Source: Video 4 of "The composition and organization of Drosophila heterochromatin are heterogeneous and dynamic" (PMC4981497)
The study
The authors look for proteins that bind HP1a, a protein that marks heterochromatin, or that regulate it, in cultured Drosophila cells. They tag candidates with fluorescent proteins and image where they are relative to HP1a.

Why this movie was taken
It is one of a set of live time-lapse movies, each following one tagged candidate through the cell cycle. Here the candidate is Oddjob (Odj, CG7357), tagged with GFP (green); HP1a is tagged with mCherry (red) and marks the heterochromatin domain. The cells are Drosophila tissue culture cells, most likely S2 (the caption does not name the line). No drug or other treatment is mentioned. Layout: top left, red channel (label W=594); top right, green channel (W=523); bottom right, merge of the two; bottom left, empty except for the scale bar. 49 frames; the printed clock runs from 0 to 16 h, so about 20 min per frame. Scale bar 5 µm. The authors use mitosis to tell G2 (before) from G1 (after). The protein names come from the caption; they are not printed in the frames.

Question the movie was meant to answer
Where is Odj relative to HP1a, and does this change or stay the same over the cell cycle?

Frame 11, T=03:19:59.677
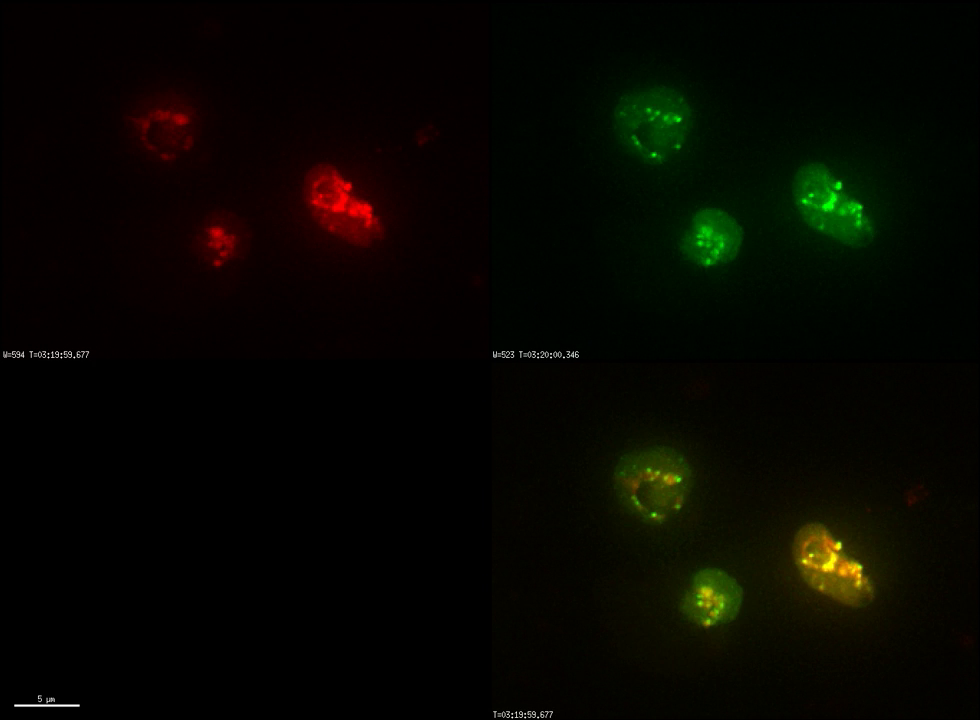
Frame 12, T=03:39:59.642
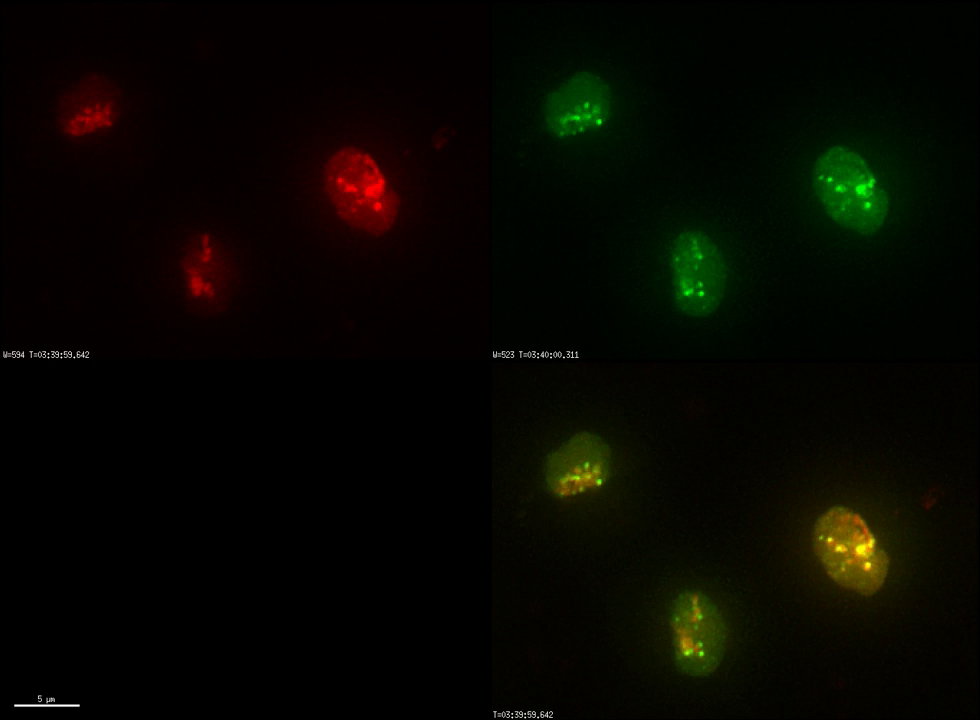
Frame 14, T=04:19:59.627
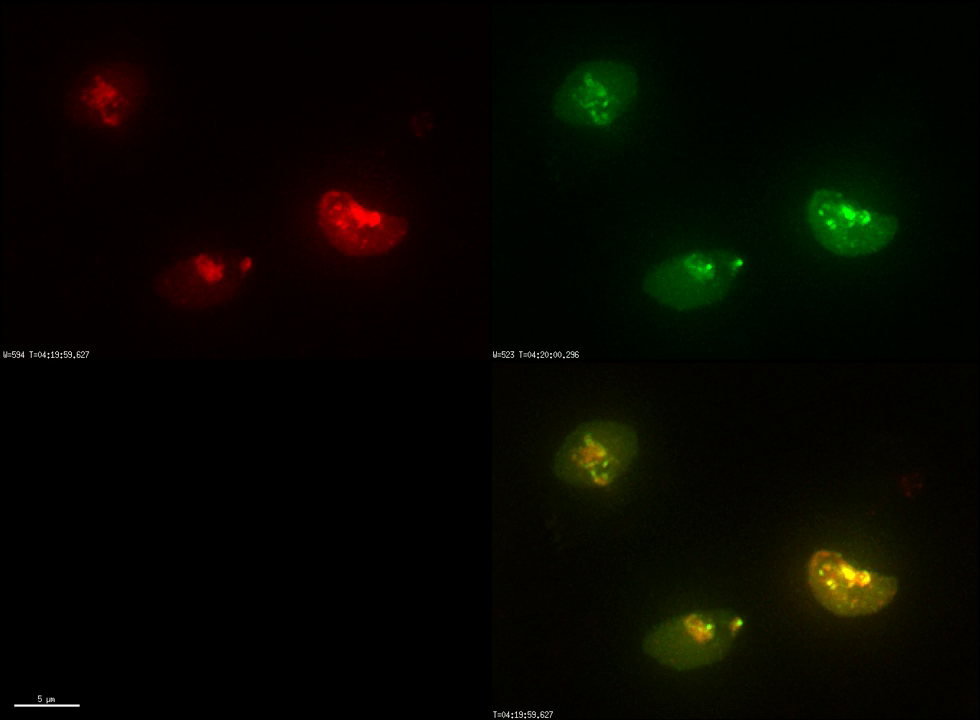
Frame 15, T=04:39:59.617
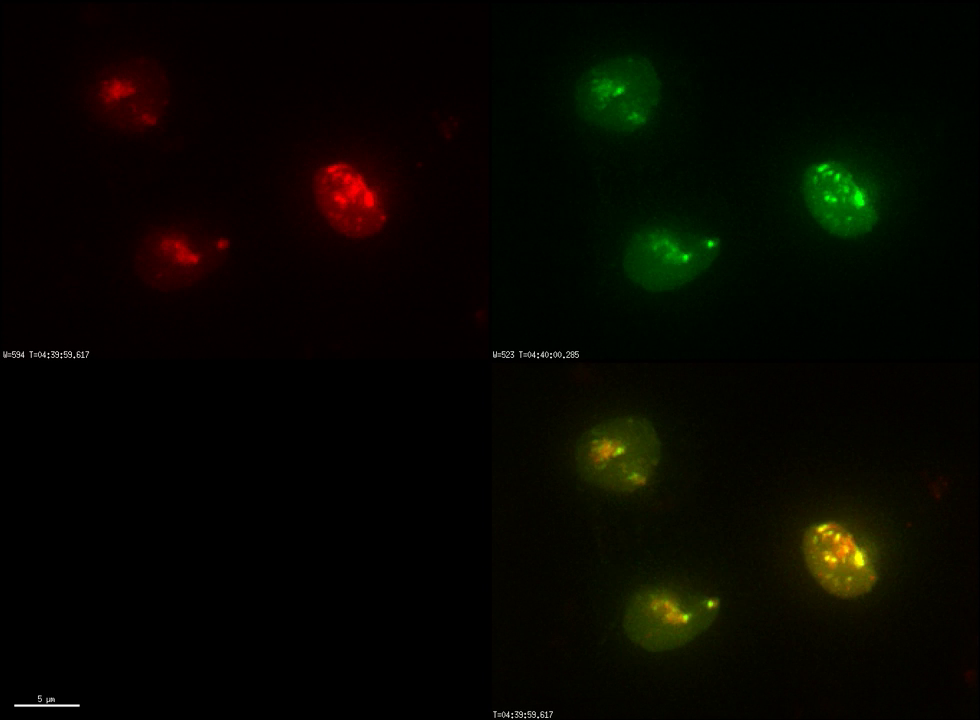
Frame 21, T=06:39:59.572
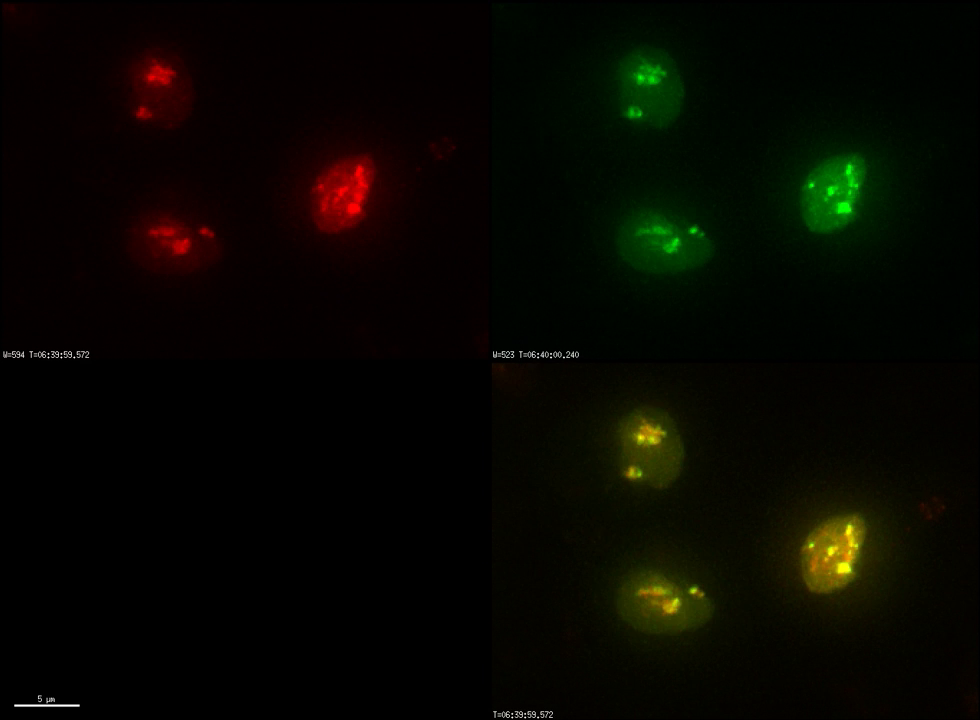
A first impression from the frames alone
Odj switches from sharp border foci to broad overlap with HP1a during G1, then back to foci late. Seen: in early G1 (frames 11-14) Odj forms sharp foci at the borders of HP1a. From about frame 18 to frame 34 the two signals largely superimpose in compact clusters. From frame 35 Odj is again focal around an HP1a-rich core. The earlier notes give a correlation of about 0.5, then 0.8, then 0.6, with the undivided neighbour near 0.8 throughout. Inference: Odj may have two binding modes, a selective one (zinc fingers on particular repeats) and an HP1a-dependent one that is added during G1 and lost later. Compactness alone does not explain it well, because the early-G1 clusters were also small yet overlapped poorly. Only one lineage was followed, and the late phase rests on one cell.

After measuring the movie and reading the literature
Oddjob's match with HP1a rises, then falls
After one fly cell divided, the protein Oddjob was poorly matched to the heterochromatin marker HP1a in both daughters, then matched it closely for about three hours, and in the only daughter that could still be followed the match dropped again as the heterochromatin spread out.

Oddjob (Odj) is a zinc-finger protein that binds HP1a. The first reader saw it go from sharp foci to broad overlap and back after one division.

What would settle the cause, a cell-cycle marker, 3D stacks, more divisions and a live HP1a-motif mutant, is not available here. What can be tested is the overlap itself. In the lower daughter the correlation averages 0.70 in frames 12-17, 0.905 in 24-34 and 0.74 in 36-49. The rise occurs in 2 of 2 daughters. The fall rests on 1 of 1, since the upper daughter leaves focus. The single undivided neighbour stays near 0.84. With an equal-sized HP1a mask in every frame the pattern remains, 0.41, 0.79 and 0.50, and registration and noise do not create it.

Some measures disagree. The brightest Odj and HP1a pixels already overlap well by frames 14-16. The distance between Odj and HP1a peaks shows the early misfit but no late one, and the claim that foci lie at HP1a borders is weak. 'Back to foci' is therefore too strong; 'less well matched' is what the numbers support.

The fall comes in one 20-minute step about eight hours after division, as HP1a spreads. Geometry is therefore a serious rival. It fails for the early phase, when domains are just as compact, and shrinking or folding late images recovers less than half of the difference. Green focus is softest in the broad phase, and Odj becomes scarce relative to HP1a in this cell but not in its neighbour. Either could contribute.

The mother, again one cell, has overlap of 0.50-0.69 in frames 1-4 and improves only in frames 5-6 as her heterochromatin condenses. The late daughter resembles her earlier state; that this is a repeating cycle is inference.

The source paper reports the rise, from this same division. Its figure stops at 6h40, takes frame 5 as G2, and its scheme draws Odj broad in G2. It shows neither the late fall nor the mother's earlier pattern. Its Fig 8 already offers sequence-specific and HP1a-based models.

The nearest paper on mechanism found that mutating the linker PxVxL motif turns broad Odj into discrete foci. Two modes are thus largely known, from static images. What is left as new is small: a measured time course, and a late fall in one cell that needs repeating before it says anything about Odj in general.

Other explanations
1. Geometry (a compact domain looks overlapped, a spread one spotty). For: the fall coincides with HP1a spreading; mother overlap rises when her area drops 1303 to 885 px; upper daughter rho -0.64. Against: early clusters (about 600-860 px) are as compact as the middle ones but match poorly; lower-daughter area does not predict overlap in frames 12-34 (rho 0.19); shrinking or folding recovers 29-46% of the difference; the fixed-area mask keeps the pattern. About 30% as main cause of the late fall, 10% of the rise. Real 3D refolding was not simulated.
2. Focus or axial blur. For: green is least sharp in frames 28-34 (0.065-0.087 vs about 0.10-0.13 in frames 11-16 and 0.10-0.125 in most of 38-49). Against: the rise precedes this and is shared by the upper daughter; sigma 3-4 px would be needed. True broadening of Odj would also lower green sharpness, so this is not decisive. About 15%.
3. Odj scarcity relative to HP1a, leaving only strong sites visible. For: ratio 0.75 to 0.44 while the neighbour's holds. Against: most of that decline (to 0.55 by frame 33) comes while overlap is highest. A contributor, about 35%; not exclusive of 1.
4. Misregistration, bleaching, noise or mask size: controls against. Under 5%.

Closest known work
PMC4981497 (source, opened): same movie, reports focal-to-broad after mitosis and says broad by the end of G2. Left over: the late fall, the mother's earlier lower overlap, and the numbers.
PMC7655104 (eLife 2020, ZAD-ZNF genes, opened): Odj broad in S2 heterochromatin; the linker PxVxL mutation V164A makes it discrete foci partly overlapping Nicknack; ChIP broad. Same: two patterns, the broad one needing the HP1a-type motif. Differs: static, no timing or reversal. This is the nearest paper for the mechanism.
PMC6382350 and PMC9531945: titles and openings only, not opened.

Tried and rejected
Pearson with the halo included is 0.87-0.98 in almost every nucleus and uninformative. The first watershed leaked into the ghost cell and was replaced. Upper-daughter frame 14 is a bad mask (excluded); frames 12-13 of that nucleus were not captured, so its earliest value rests on frame 11. Totals of Odj and HP1a were computed but are unreliable in processed, projected frames; only ratios against the neighbour are used. Border-foci and peak-distance tests gave weak or contrary late results. Comparison in other movies was untracked and coarse; one run stopped on HP2 and was redone.

